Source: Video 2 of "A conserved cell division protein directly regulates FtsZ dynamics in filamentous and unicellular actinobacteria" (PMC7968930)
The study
The authors examine SepH, a protein of previously unknown function in the filamentous bacterium Streptomyces venezuelae, by deleting its gene and filming live cells, alongside biochemistry. Streptomyces grows as branching hyphae and has two kinds of division, vegetative cross-walls and sporulation septa; both need FtsZ, the tubulin-like protein that forms Z-rings at division sites.

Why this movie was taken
It shows the ΔsepH mutant (strain MB750); Video 1 is the wild-type counterpart. The strain carries an extra copy of ftsZ fused to the fluorescent protein YPet, under the native ftsZ promoter. Left panel: FtsZ-YPet fluorescence (yellow), reporting where FtsZ is. Right panel: DIC image of the same field, showing hyphal shape, with a clock in minutes (0 to 780 in the frames seen). Hyphae grow in a microfluidic plate at 30°C, fed growth medium and then spent medium; the methods give one image every 10 min, starting about 8 h after spore germination. Scale bar 10 µm.

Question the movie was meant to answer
How do hyphae without SepH grow and develop, and where and when does FtsZ localize in them?

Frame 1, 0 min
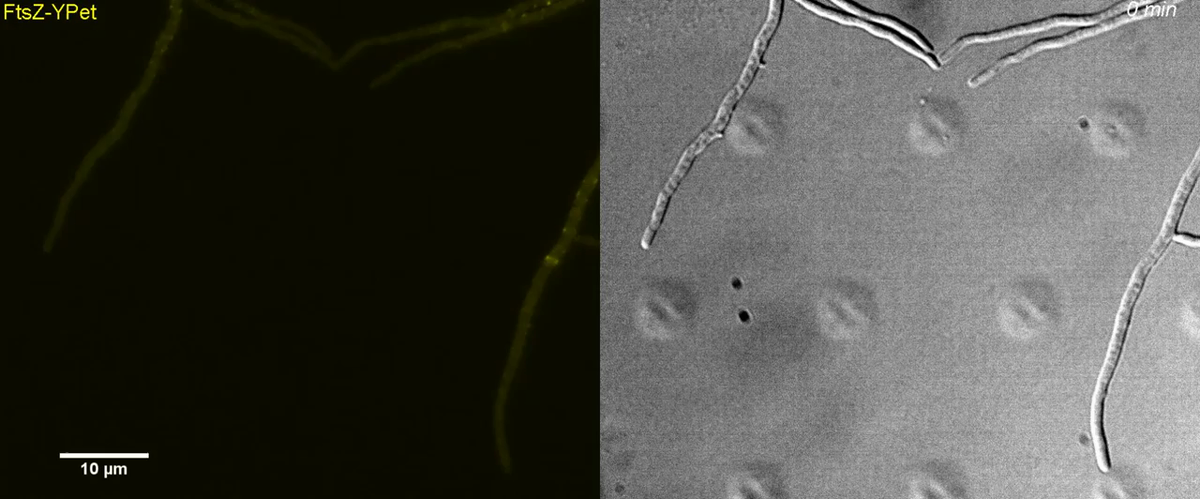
These are vegetative hyphae of *Streptomyces venezuelae* lacking SepH. Each hypha is a long tube of shared cytoplasm holding many chromosomes. In *Streptomyces* generally, new wall is added at the tips, guided by DivIVA, and branches arise from new tips along the sides. FtsZ is not needed for this growth. During vegetative growth it forms occasional single Z-rings that build cross-walls, which divide the hypha into compartments without separating them. In sporulation, FtsZ levels rise and ladders of regularly spaced rings cut a hypha into spores. The movie asks which of these steps falters without SepH.

At the start the hyphae are smooth, slender and unconstricted, one bears a side branch, and open medium lies ahead of their tips. FtsZ-YPet is mostly faint and diffuse along them, so the protein is present but largely unassembled, with a few small foci in older regions. One hypha has a brighter band across it just tipward of its branch, roughly 25 µm behind the tip; this is probably a vegetative Z-ring, though one frame cannot show whether it is stable or will yield a cross-wall. The long stretch of hypha opposite has no clear ring. Sparse rings are normal at this stage, so this alone does not reveal a defect.

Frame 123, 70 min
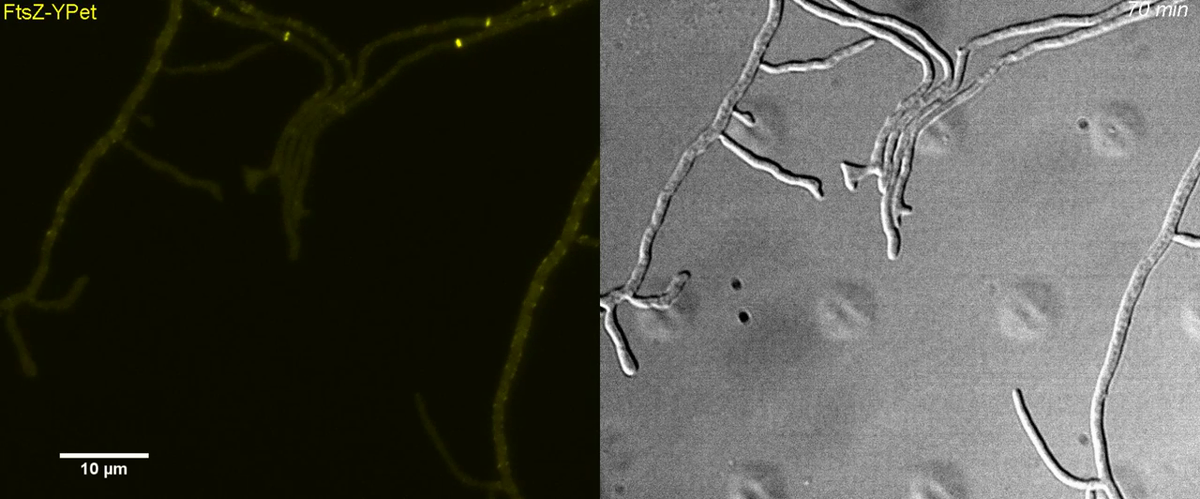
The ΔsepH hyphae are growing vigorously, so losing SepH does not block polar growth or branching in this vegetative phase. In 70 min the hyphae that converged into a bundle carry their leading tip a little over 20 µm forward, while new lateral branches lengthen and the neighbouring hypha's end divides into two arms. In *Streptomyces coelicolor*, most new tips come from DivIVA clusters split from existing tip complexes (PMC3297577), which probably explains branches near apices.

FtsZ-YPet stays dim and diffuse in the young tips but condenses in older hypha. In the two adjacent hyphae on the right, bands flare at 30 min, waver, and from about 60 min settle as compact cross-bands, one roughly 34 µm behind its tip; the pair feeding the bundle from the left gains two more by 70 min. These fit Z-rings for vegetative cross-walls. Other assemblies do not last: the band I called a probable vegetative Z-ring at 0 min was gone by 20 min, so it was transient, and another on the left trunk fades after 60 min. FtsZ can therefore still assemble without SepH; how reliably rings mature needs comparison with wild type.

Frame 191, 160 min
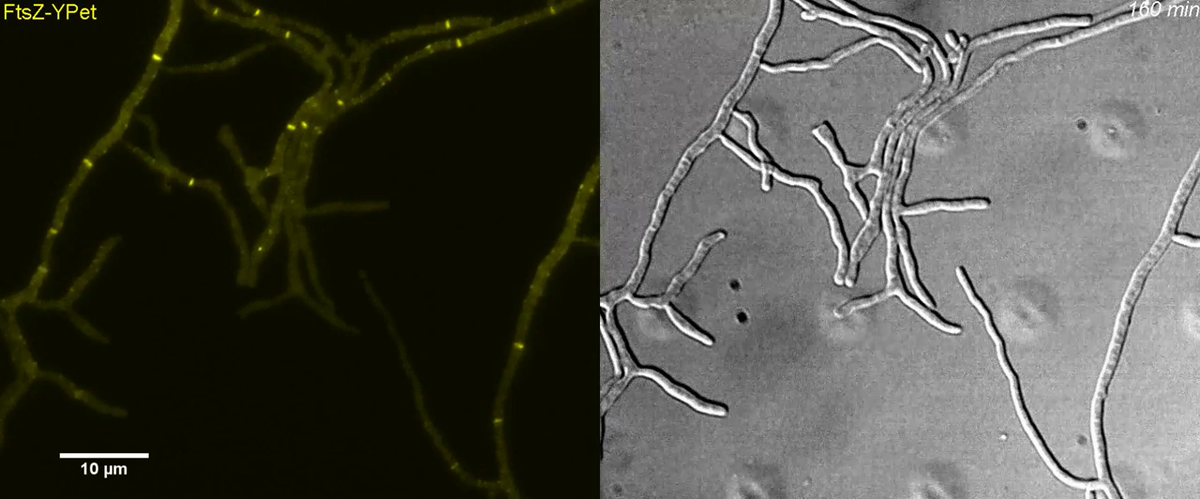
The ΔsepH hyphae are now compartmentalizing their older parts while still extending at the tips. By about 130 min the left-hand trunk carries three bands, about 14 and 9 µm apart, and the opposite hypha two about 9 µm apart; most hold position to 160 min. In the left trunk's lateral branch, several foci condense into a ring about 14 µm behind the tip, as expected if short FtsZ filaments coalesce. Many other foci in these trunks only flicker.

A collapse shows that at least one ring built a sealing wall. Between 100 and 110 min the older part of the upper right-hand hypha loses FtsZ-YPet and flattens, probably by lysis, while the part nearer the bundle stays plump and ends bluntly where a cross-band had sat since 60 min. In other work, FtsZ-dependent cross-walls contain lysis in wild type (PMC5680176). A new band forms about 5 µm from the blunt end by 120 min. The neighbouring hypha's persistent band also has a transverse line in DIC, so it too probably marks a cross-wall.

Tips stay diffuse and ring-free. The bundle's leading tip split around 100 min, and the lone branch on the far hypha advanced about 15 µm in 90 min. Without ladders or constrictions, this remains vegetative division.

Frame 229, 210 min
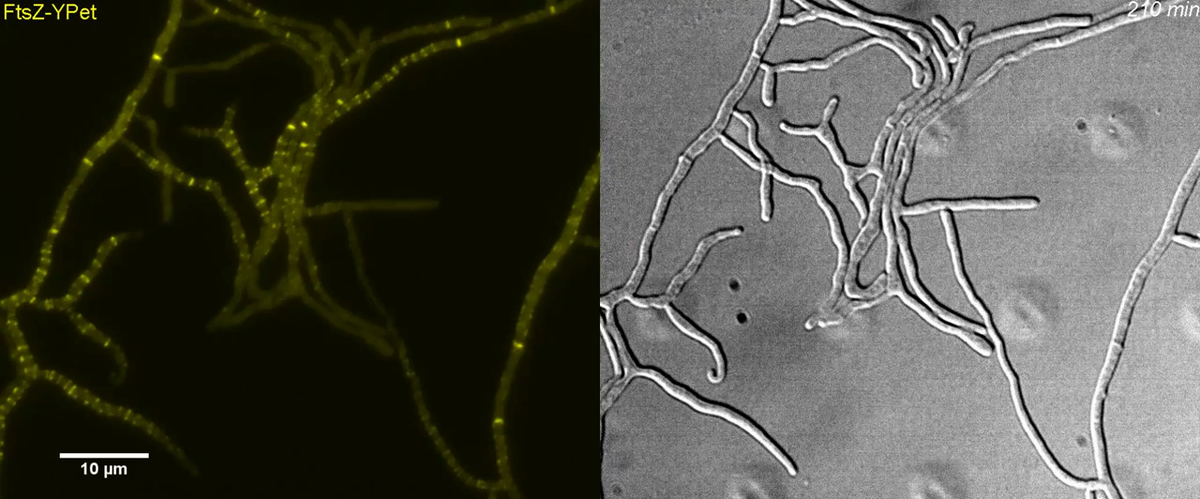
The ΔsepH hyphae now switch from sparse, cross-wall-type FtsZ assembly to multiple closely spaced bands, apparently the start of sporulation ladders. Bands multiply in the hypha feeding the bundle from the right by 180–190 min. They then appear in the lower left hyphae and the bundle's side branches, reaching roughly 1–2 µm spacing in places by 210 min. SepH is therefore not needed to start multiple-ring assembly, which probably follows developmental upregulation of *ftsZ*.

The switch may run compartment by compartment: in the left trunk's lateral branch, the segment behind the persistent ring brightens and bands first, while the segment beyond it stays dim until about 210 min. This suggests, without proving, that the ring marks a cross-wall.

Band brightness and spacing are uneven, and DIC shows no constrictions, so maturation is untested. Polar growth also continues: one lower left tip advances about 10 µm without slowing although bands form behind it. In wild type, clear ladders were reported at about the time growth stops (PMC4852455), and in Video 1 a branch still gains about 5 µm as its first bands appear. Some overlap is therefore normal and does not by itself point to SepH.

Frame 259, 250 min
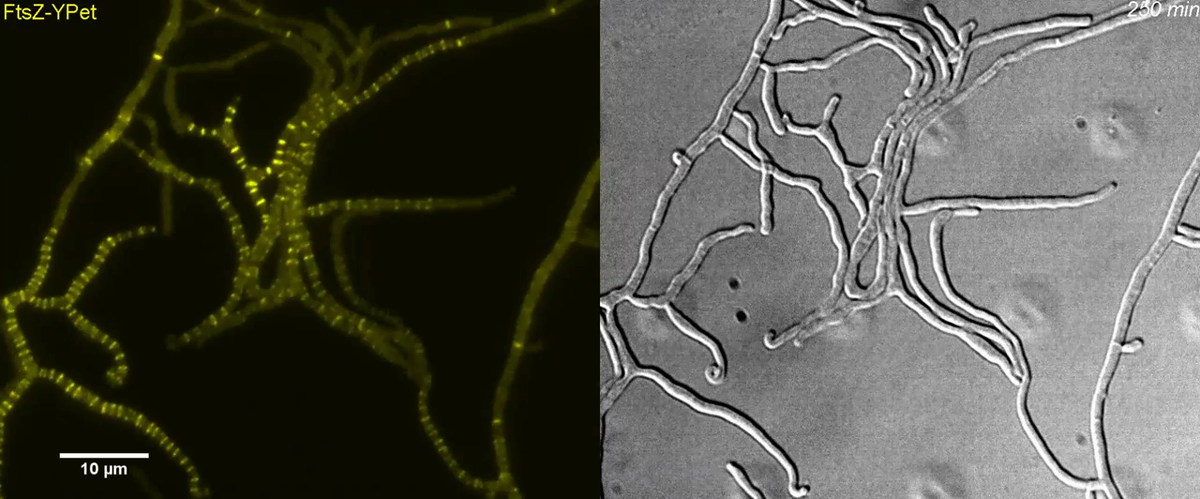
The ΔsepH hyphae now extend sporulation-type FtsZ assembly through most younger branches. Scattered foci and partial bands become ladders, first in the lower left hyphae, then in the bundle's advancing arms and right-hand side branch by 240–250 min. In the bundle's forked branch, rings brighten sharply from 240 to 250 min, consistent with cytoplasmic FtsZ filaments condensing into fewer, denser structures. Neighbouring ladders remain dimmer, so compartments are not synchronized.

Polar growth is stopping in the earliest ladder-forming hyphae: the lower left tip that was still advancing at 210 min nearly halts by about 230 min and curls. Arrest may therefore follow ladder onset, although the right-hand side branch still extends about 8 µm while acquiring bands.

Older trunks keep isolated bands that hold both position and brightness, and DIC shows a transverse line at the left trunk's middle band and at the right-hand hypha's upper band. By 230 min a short lateral branch emerges beside each of these two lines. This fits completed vegetative cross-walls in compartments that stay vegetative, with new growth sites chosen next to the wall. DIC shows no clear sporulation constrictions, so whether the ladders can build septa is still open.

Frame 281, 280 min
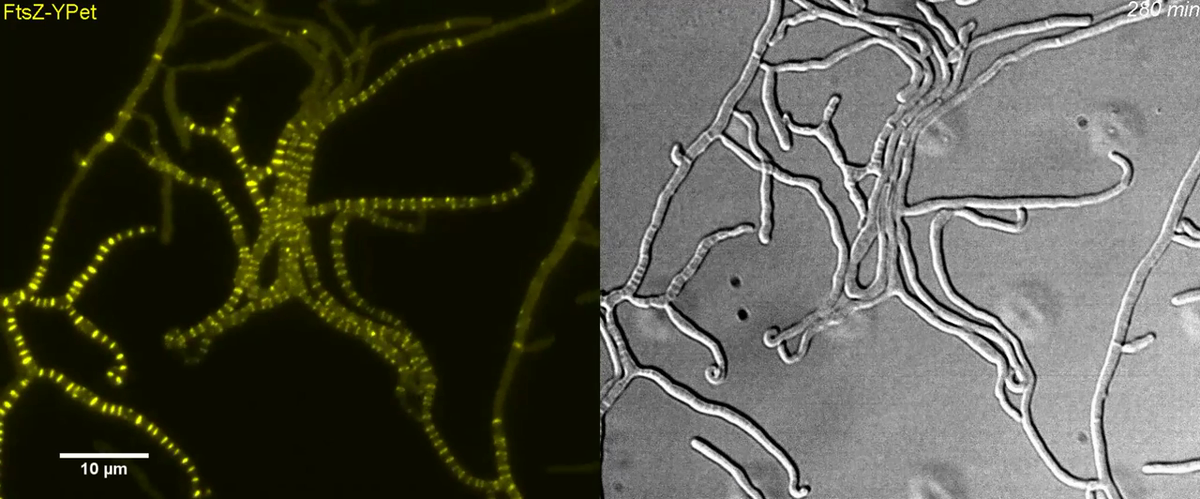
The ΔsepH hyphae are now consolidating their ladders, with neighbouring compartments at different stages. In the lower left, crowded, uneven bands resolve by 270–280 min into bright, well-separated rings while the signal between them falls, as expected if loose FtsZ filaments condense into mature Z-rings. Without SepH, strong rings can therefore still form. DIC shows faint transverse lines in some of these hyphae by about 280 min, so septum synthesis may already be starting there.

The bundle and its branches follow. The right-hand side branch fills with rings while its tip advances roughly 4–5 µm and curls. The tip hardly moves after 270 min, and bands reach the curl by 280. The curved hypha beneath it, which is the far hypha's lone branch, has grown up to the side branch, turned and followed it; it goes from nearly diffuse to laddered behind a still-advancing tip that now hooks. Both strengthen the idea that ladders begin before growth arrests.

The left trunk supports compartment-level control: its lower segment carries bright rings, but the adjoining segment stays dim, with isolated bands and one newly bright focus near a branch.

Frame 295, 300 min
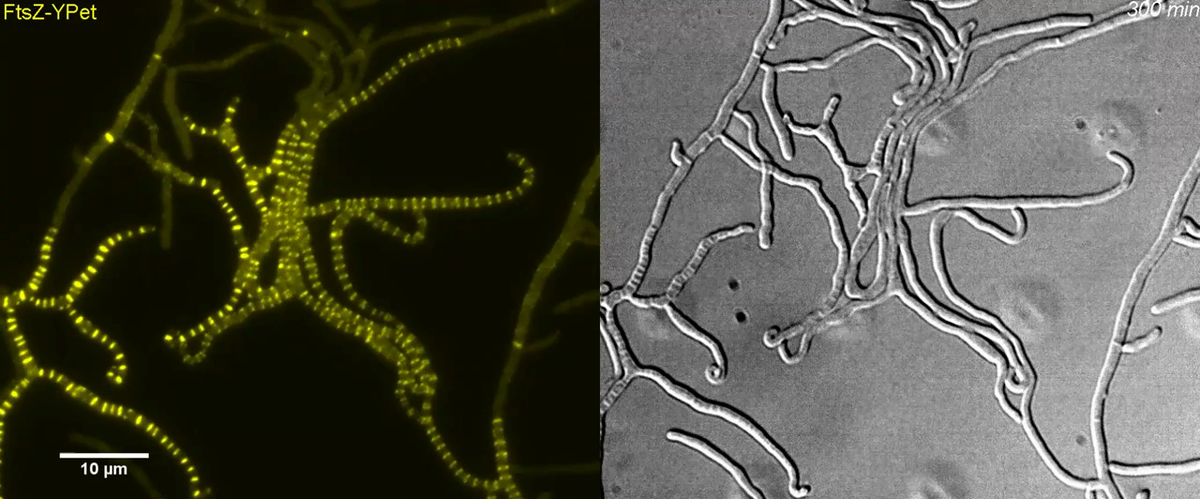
The ΔsepH hyphae are now completing their ladders out to the arrested tips. The right-hand side branch carries clear rings around its curl without further extension, and the curved hypha's hooked tip beneath it goes from mostly diffuse to laddered by 290 min, barely advancing. In the bundle, scattered foci give way to more regular bands, many seen as paired spots at the hyphal edges, as expected for a ring viewed side-on. The branch curving into the bundle from the left is further along: its rings sharpen while the signal between them drops, probably as loose FtsZ filaments are drawn into them.

Growth and ladder formation still separate by hypha. The unladdered hyphae at the lower left and lower right gain roughly 3–4 µm, so medium conditions alone have not stopped growth everywhere.

In DIC, transverse lines are now distinct along the earliest-laddered hyphae at the lower left, at about the ring spacing. They are probably sporulation septa forming under the rings, although no constriction separates the compartments yet.

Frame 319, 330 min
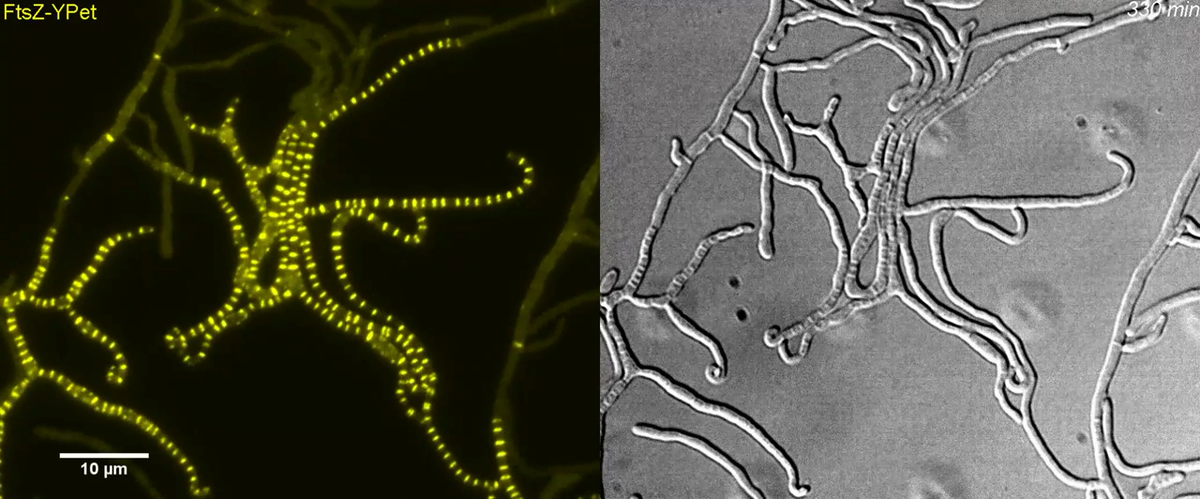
The ΔsepH hyphae are now maturing most bundle ladders almost together. Faint paired spots strengthen into solid bars, mainly by 320 min, while the signal between them falls and ring positions barely change. The curved hypha follows out to its hooked tip, with rings averaging about 1.3 µm apart but varying from roughly 0.9 to 1.8 µm. This fits established rings recruiting the remaining FtsZ, rather than new sites being chosen.

Septation probably follows: in DIC, transverse lines now appear along the bundle and its left-hand arms, matching laddered regions, and are clearer in the lower left trunk. The hyphae remain joined, without deep constrictions. In the earliest ladders, at the lower left, some rings begin to dim as haze and small foci return, perhaps disassembling after septum synthesis, or failing.

Condensation is uneven: short segments near the bundle's fork and lower arm stay diffuse with only scattered foci, and the left trunk's lateral branch still has blurred, unresolved bands behind its persistent ring. These are candidate failures of ring assembly. The unladdered lower left hypha still extends about 4 µm.

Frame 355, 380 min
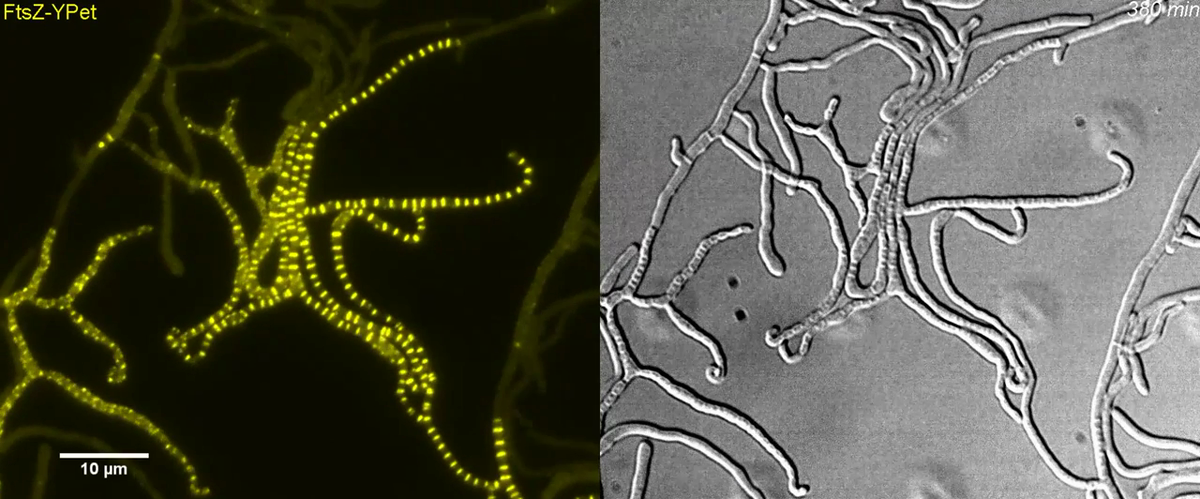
The ΔsepH hyphae are now dismantling their oldest ladders while younger ones hold, roughly in the order they formed. In the lower left hyphae, rings that were bright bars at 330 min fade over the next 50 min into small foci and haze, and the left trunk's lower segment loses nearly all its bands. The branch curving into the bundle and the small forked branch beside it follow, with rings shrinking to weak spots. DIC shows transverse lines in several fading regions, so FtsZ is probably leaving after septum synthesis.

One ladder instead looks abortive. In the left trunk's lateral branch, the segment behind the persistent ring was among the first to band, but its bands never resolved into even bars; by 380 min they have melted into diffuse signal, and DIC shows that segment smooth, unlike the segmented stretch beyond the ring.

The bundle and right-hand side branch keep strong, fixed rings, as expected while septa are being built. The diffuse patches near the fork and lower arm have not resolved, so they look like lasting gaps rather than delays.

The left trunk's isolated upper ring persists, and unladdered hyphae at the lower left and right still extend, so vegetative growth continues alongside.

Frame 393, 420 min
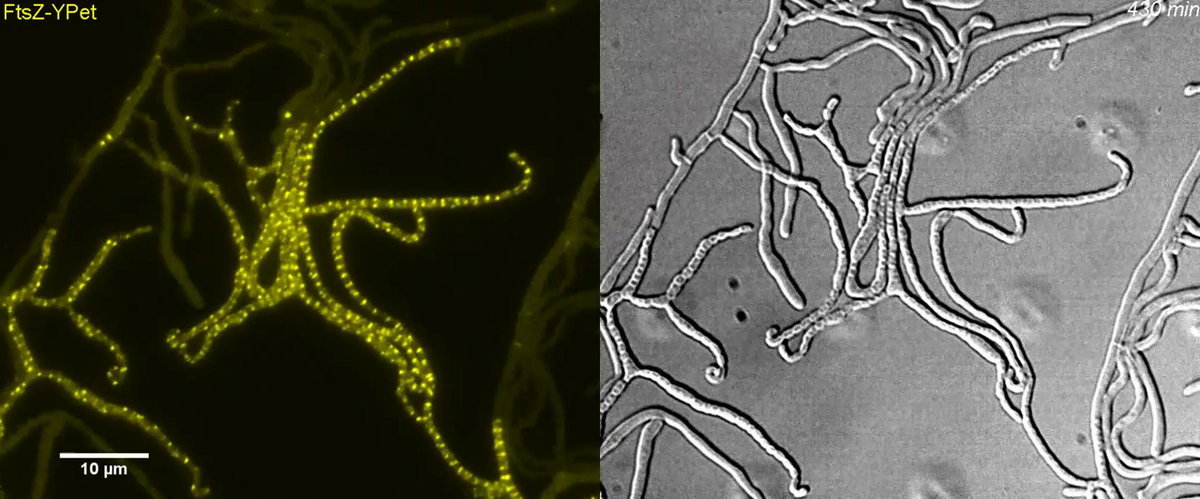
The ΔsepH bundle now enters the ladder dismantling that its older neighbours began. In the bundle and its lower left arms, bars lose contrast from about 400 min and break into small spots and haze by 430. The right-hand side branch and the curved hypha's hooked tip keep clear rings until about 420 min, then weaken too. Hyphae that laddered nearly together therefore release FtsZ nearly together, probably because rings run a similar course within shared compartments. Bleaching could dim rings but would not turn bars into scattered foci.

DIC shows clearer segmentation in the bundle and lower left hyphae, supporting septum synthesis before FtsZ leaves. The side branch remains smoother, and no spores have separated, so complete septation at every ring is unproven.

Unladdered hyphae keep dim, diffuse FtsZ and keep growing: the one left of the bundle extends about 5 µm and those at the lower right lengthen and curve. The left trunk's isolated ring persists, though weaker, unlike the short-lived ladders.

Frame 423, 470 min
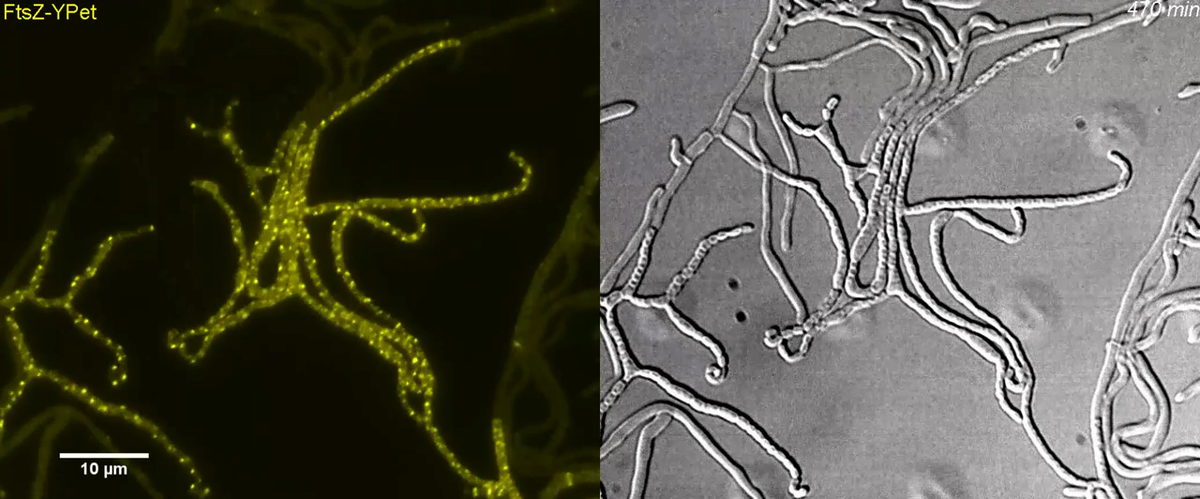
Part of the ΔsepH mycelium now probably lyses as one connected compartment. Between 460 and 470 min the upper left trunk between its isolated ring and the band at its branch junction, the proximal part of its lateral branch, a thin side branch and the unladdered hyphae left of the bundle all lose FtsZ-YPet to background, and in DIC they become thinner and flatter, as expected if turgor and cytoplasm escape. One of those hyphae had been extending until it met the bundle's lower left arms. Bleaching or slow degradation would not strike only some hyphae within 10 min; the trigger is unknown.

The loss stops sharply at three long-lived FtsZ band sites: the trunk's isolated ring, the trunk band at the junction, and the lateral branch's persistent ring, beyond which the laddered segment keeps its signal. This strongly supports sealed vegetative cross-walls without SepH. Conversely, the lateral branch's proximal segment, where the early bands never resolved, collapses as a unit with the trunk, so those bands probably built no sealing septa.

Elsewhere, ladder dismantling continues: bars in the bundle and then the right-hand side branch become small spots on diffuse signal. DIC shows rounder, prespore-like compartments in the lower left, still joined.

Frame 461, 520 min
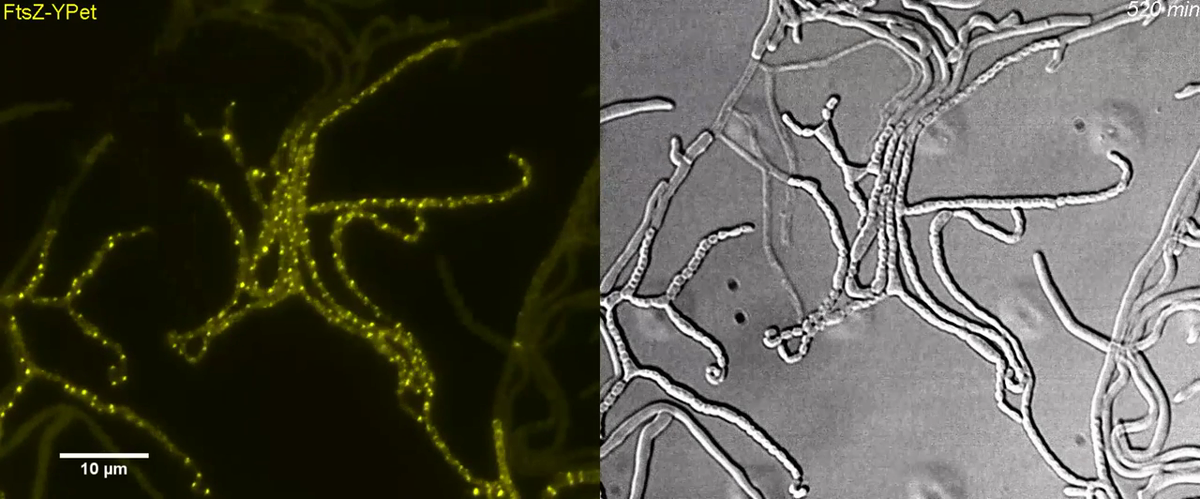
The ΔsepH hyphae are now finishing ladder dismantling and turning septated filaments into chains of prespore-like compartments. In the bundle, the right-hand side branch and the curved hypha, FtsZ-YPet signal between foci drops gradually, leaving discrete dots, many single or paired, rather than bars. FtsZ has probably left most rings, with small remnants or clusters persisting; falling levels, through degradation or reduced synthesis, could explain the fading haze. DIC shows clearer segmentation and beading in the bundle and side branch, but the compartments stay attached.

The lysis reading is strengthened: affected hyphae flatten progressively into ghosts, while the laddered segment of the trunk's branch and a short piece of trunk keep their relief beyond sharp boundaries. No further compartments collapse, as expected if cross-walls contain the damage.

Meanwhile, a vegetative hypha grows out of the right-hand network, its tip advancing about 10 µm between 480 and 520 min with dim, diffuse FtsZ-YPet and no rings. Polar growth thus continues alongside sporulation.

